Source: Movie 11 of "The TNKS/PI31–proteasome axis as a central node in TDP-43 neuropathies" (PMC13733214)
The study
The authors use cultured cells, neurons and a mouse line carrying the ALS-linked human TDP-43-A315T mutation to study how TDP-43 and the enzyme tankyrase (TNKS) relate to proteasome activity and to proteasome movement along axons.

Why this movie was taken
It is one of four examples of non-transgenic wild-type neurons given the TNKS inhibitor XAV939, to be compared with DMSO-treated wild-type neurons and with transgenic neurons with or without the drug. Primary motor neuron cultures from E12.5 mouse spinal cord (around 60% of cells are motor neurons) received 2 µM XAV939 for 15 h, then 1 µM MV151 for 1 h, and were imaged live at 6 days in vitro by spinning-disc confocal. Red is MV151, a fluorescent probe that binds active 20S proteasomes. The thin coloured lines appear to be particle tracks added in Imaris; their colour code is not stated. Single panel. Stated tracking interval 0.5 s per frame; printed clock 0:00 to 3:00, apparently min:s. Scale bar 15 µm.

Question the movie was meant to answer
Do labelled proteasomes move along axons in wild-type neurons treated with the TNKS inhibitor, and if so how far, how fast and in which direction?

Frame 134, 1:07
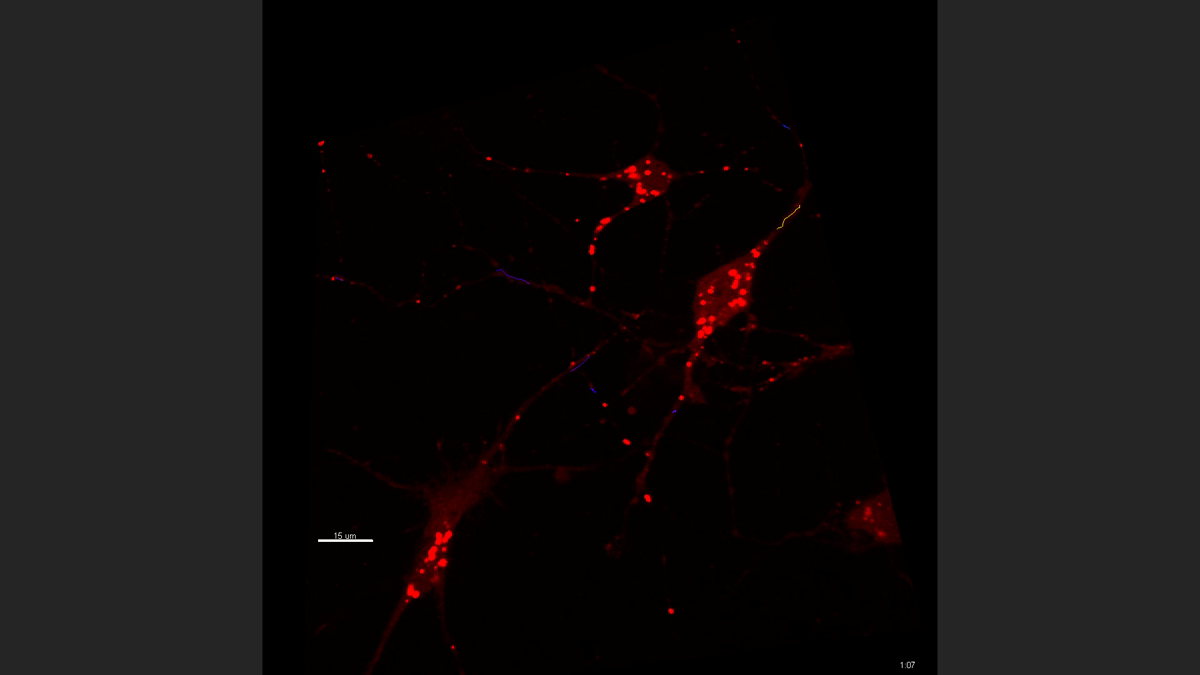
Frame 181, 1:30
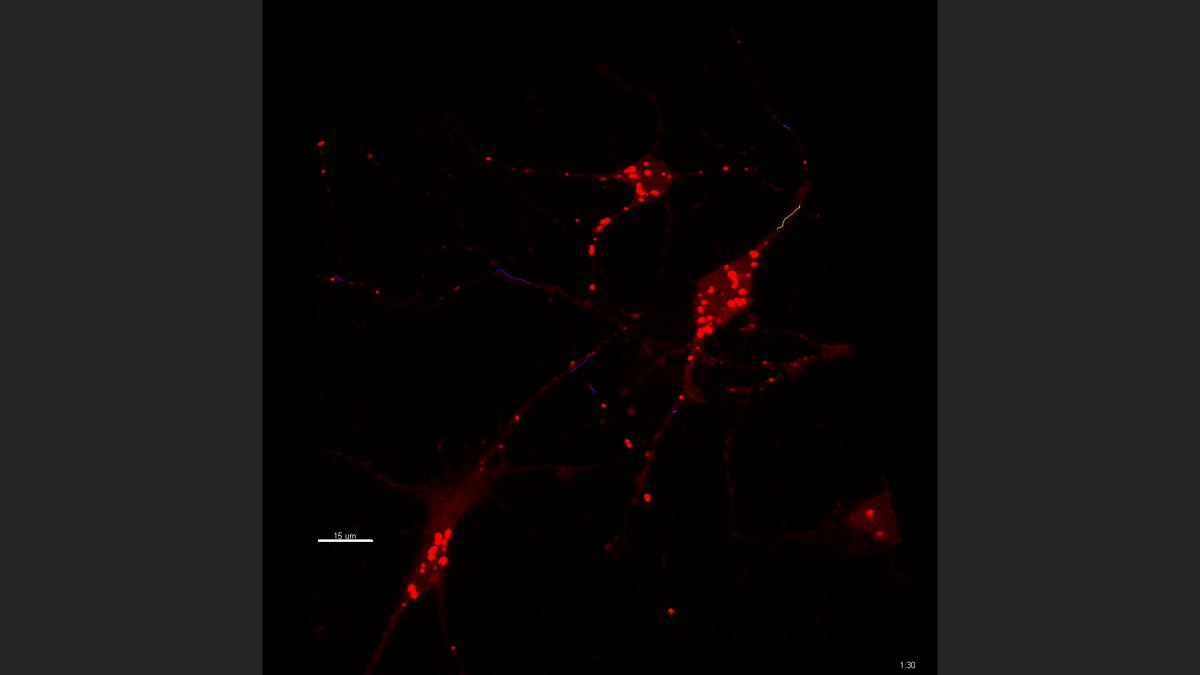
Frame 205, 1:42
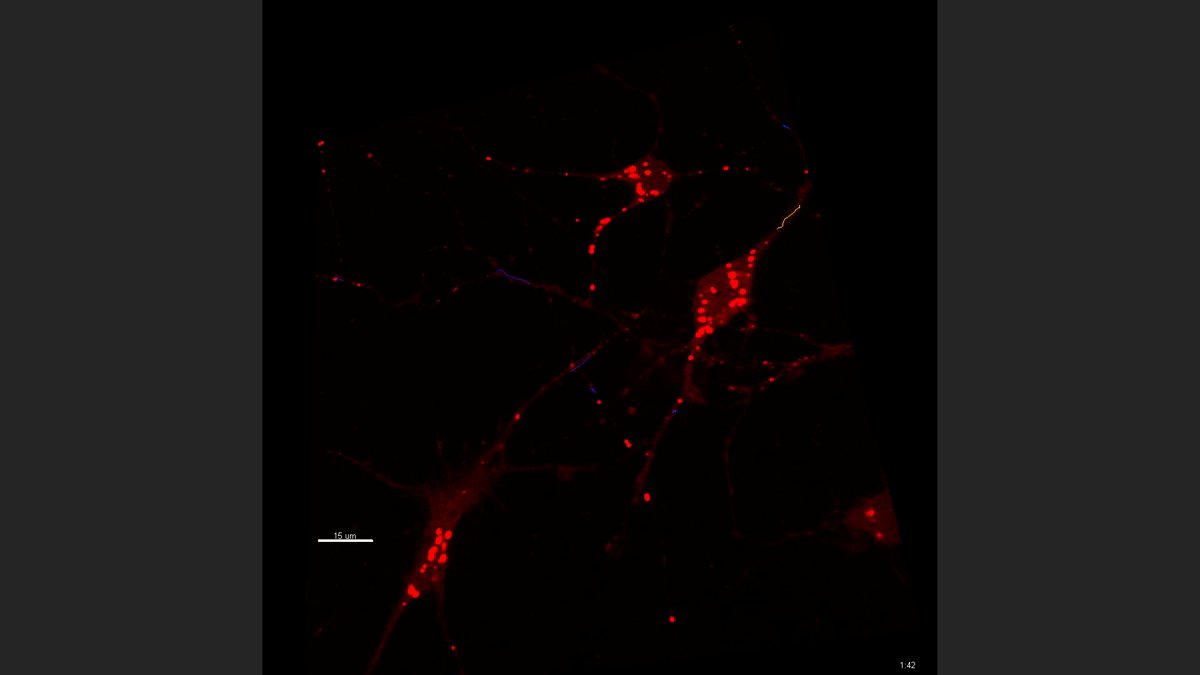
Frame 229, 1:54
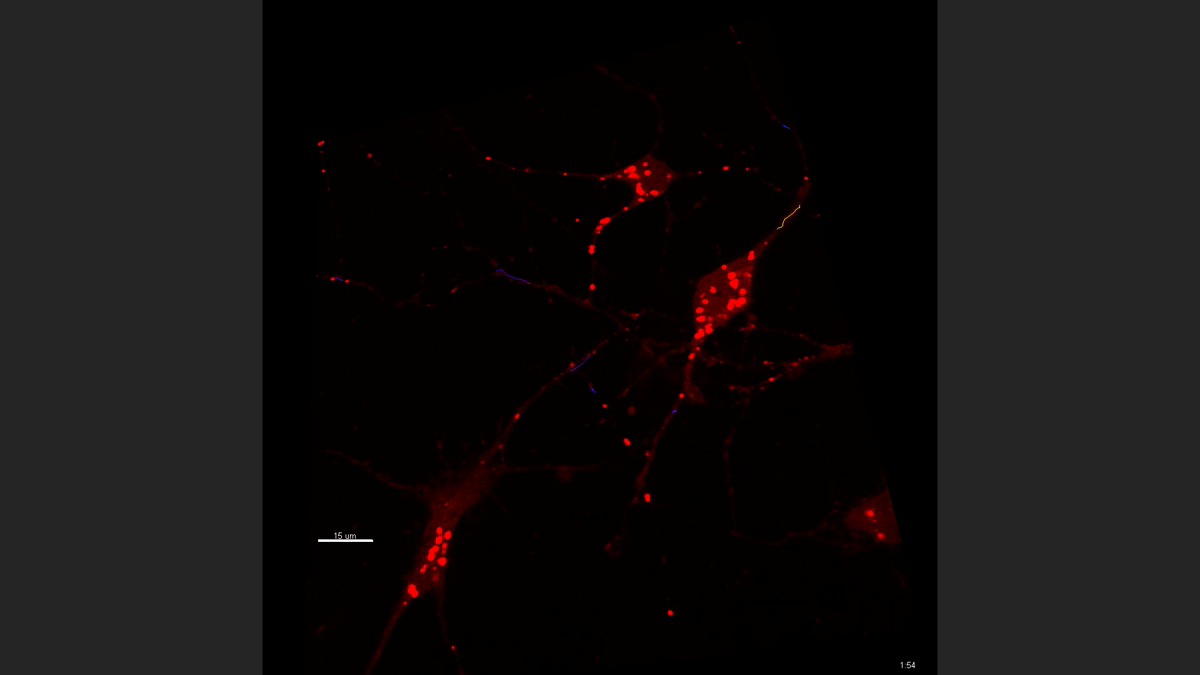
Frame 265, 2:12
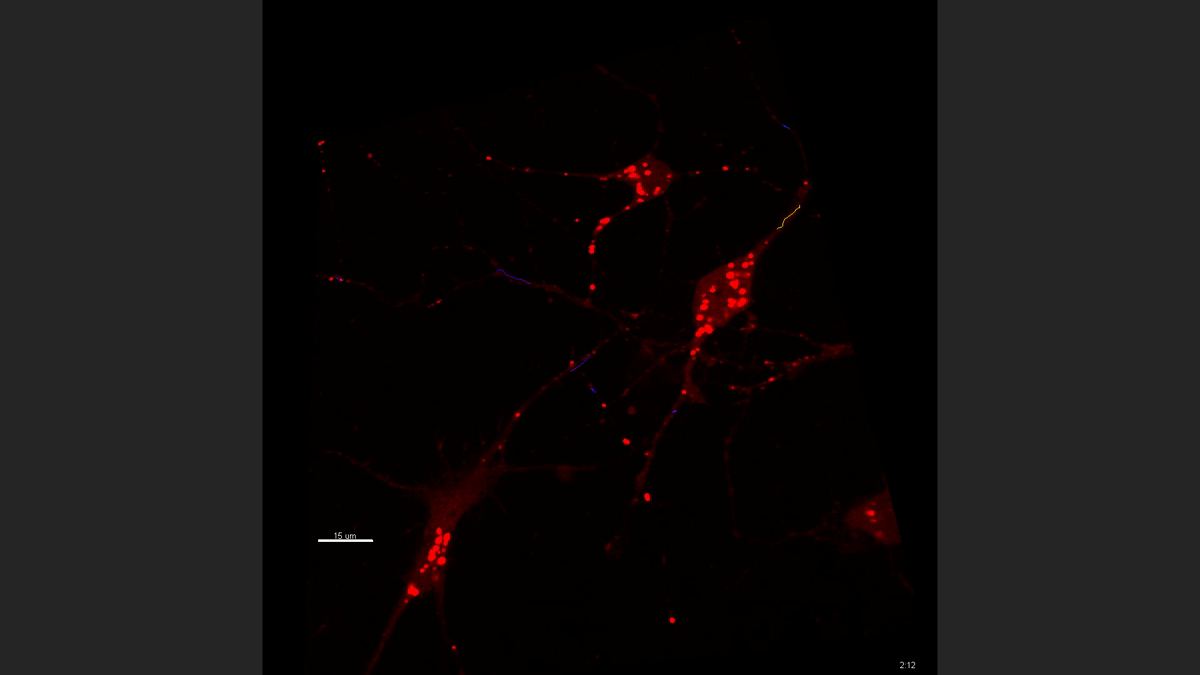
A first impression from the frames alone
One carrier repeats a sawtooth cycle: slow creep out, fast snap back, at near-regular intervals. Seen: the punctum runs outward early (by 0:30), then stays within a stretch of about 2 µm. It creeps one way over roughly 8-10 s and returns in about 2 s or less. The recorded snaps are near 1:39, 1:56, 2:13 and 2:32, so intervals are about 17-19 s. Nearby parked puncta do not follow it, which argues against movement of the whole neurite. Inference: a motor pulls against an elastic tether until it detaches, making the carrier a natural force gauge. Other readings are opposing motors with different speeds, or rhythmic shortening of a thin process that carries only this punctum. Few cycles were seen, so the regularity may be chance.

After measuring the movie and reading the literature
Proteasome particle creeps out and snaps back repeatedly
In one culture of drug-treated mouse neurons, one bright proteasome-labelled particle (and a second one for two cycles) repeatedly creeps about 2 µm along a thin process and jumps back several times faster; whether a leash or unequal opposing motors pulls it back could not be tested.

What cannot be tested comes first. Nothing in this movie tests the cause: there is no motor block, no change of laser power, no faster imaging, and no marker of membrane or microtubules. The paper's own kymograph figure could not be viewed. What follows is a behaviour of one particle, with a shorter second example, in one movie.

A bright MV151 spot in a wild-type neuron culture given a tankyrase inhibitor runs several micrometres along a thin process, halts beside a meeting point of three faint processes, and then shuttles over about 2-2.5 µm. On four late cycles the return crosses the central 1.2 µm in 0.7-1.4 s, while the outward creep takes 2.4-4.8 s. Neighbouring structures shift at most 0.2 µm when the spot jumps 0.7-2.4 µm, and the processes look unmoved. Drift and whole-neurite motion are therefore unlikely.

The rhythm is not established. The last intervals are 16-20 s, but all six span 14 to 48 s.

A second spot in the same movie climbs slowly and drops about 1.1-1.2 µm within one frame, twice, out of step with the first. Under a strict criterion the first spot scored five successive snaps and no other of 105 tracks here, or 606 in five other movies, scored more than two. The two hits elsewhere did not hold up in kymographs. One spot in another inhibitor-treated movie shows a weaker, slower asymmetry three times. A looser threshold gives hits in every movie, mostly noise among those viewed. So the strong form is rare, and no comparison between drug and control is possible.

The second spot resembles endosomes in axons that load an elastic leash, stall and recoil when dynein lets go, an effect provoked there by illumination. The first fits less well: it returns at under 2 µm/s over several frames, two of four ramps do not slow before the snap, and it often rests before pulling again. Unequal opposing motors, known to reverse vesicles without other help, explain it about as well. The 'force gauge' reading is not supported.

The source text already names 'oscillatory' proteasomes and scores motion in 10-20 s windows; all six supplement pages show no such trace. What remains new is narrow: a slow, one-way-fast sawtooth in proteasome-labelled cargo. It is a new example of a known kind. Faster imaging at several laser powers, with a dynein block, would separate the accounts.

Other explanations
1. Opposing motors of unequal speed (about 45%). For: speeds of 1-2 µm/s are in the motor range (dynein complexes 1.46, a kinesin-3 0.80 µm/s); rests at both ends; turning point at a junction where tracks may end (inference). Against: does not by itself explain a shared turning zone, or the one-frame drops of the second punctum.

2. Light-induced tethering (about 15%, part of the 40% elastic share). For: published precedent of confined repeated jumps under 2 µm. Against: that effect was striking only for certain nanoparticles and rare (<6%) with a membrane dye or quantum dots; the laser power is not known to me.

3. Rhythmic shortening of a process carrying only this spot (about 10%). Against: elements on the joined processes and the processes themselves do not move. A very thin unlabelled strand cannot be excluded.

4. Drift, focus, codec or tracking artefact (about 3%). Against: displacement well above references, visible in an untracked kymograph, and not in step with the second punctum (correlation -0.03).

5. A regular timer (about 2%). Against: intervals 14-48 s.

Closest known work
Nearest: PMC4674899 (opened). Axonal endosomes show repeated gradual stalls and fast reversals, mostly within <2 µm, explained as dynein loading a microtubule-centred elastic tether provoked by illumination. Same: confined slow stall and fast return along the track. Differs: recoil about 150 ms, up to 100 µm/s; here A takes about 0.7-2.4 s over 1.2 µm and repeats every 14-48 s. Left as new: only the cargo label (MV151 proteasome spots) and the slower time scale.

PMC10662051 (opened, passages): dynein plus kinesin-3 on vesicles give runs, pauses and reversals without regulators. Same: motor-speed reversals. Differs: in vitro, no confined sawtooth in the passages read.

PMC7873188 (abstract opening only): vesicle precursors pause at microtubule ends.

PMC13733214 (source, opened): names 'oscillatory' proteasomes.

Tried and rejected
Rejected: drift or whole-neurite motion; coupling to the large spot B (correlation 0.09); shared timing with the second punctum (-0.03); a regular clock.

Screens: the first had a bug and returned nothing anywhere, including the known case; discarded. The second recovered the target. A stricter one (at least two fast moves of 1.0 µm in 1.5 s the same way with a slower return and no fast opposite move) gave 4 hits of 105 tracks here and 2 of 606 in the five others; the target scored 5 in a row and no other track more than 2. Kymographs show the other 2 hits here are mainly net runs with stops, one joining different spots. Of the 2 elsewhere (both MOESM14) one is a net run and one a track off any clear moving spot. At a looser 0.8 µm threshold hits appear in every movie (6 here; 1, 3, 2, 6, 3 elsewhere). At this threshold the target scored only 2 in a row. Of nine loose hits in the other movies viewed as kymographs over checks, most are noise, linking errors or symmetric reversals; the exception is MOESM16 (829, 522). Seven of the 15 loose hits elsewhere were not viewed.

My earlier statement that MOESM16 had no repeated same-direction asymmetry was wrong and is corrected. MOESM14's pixel size was assumed (0.25 µm/px; its bar is 39 px, a check, label unread), so its negative is weak. Absence in DMSO or transgenic movies is not evidence of a drug effect.

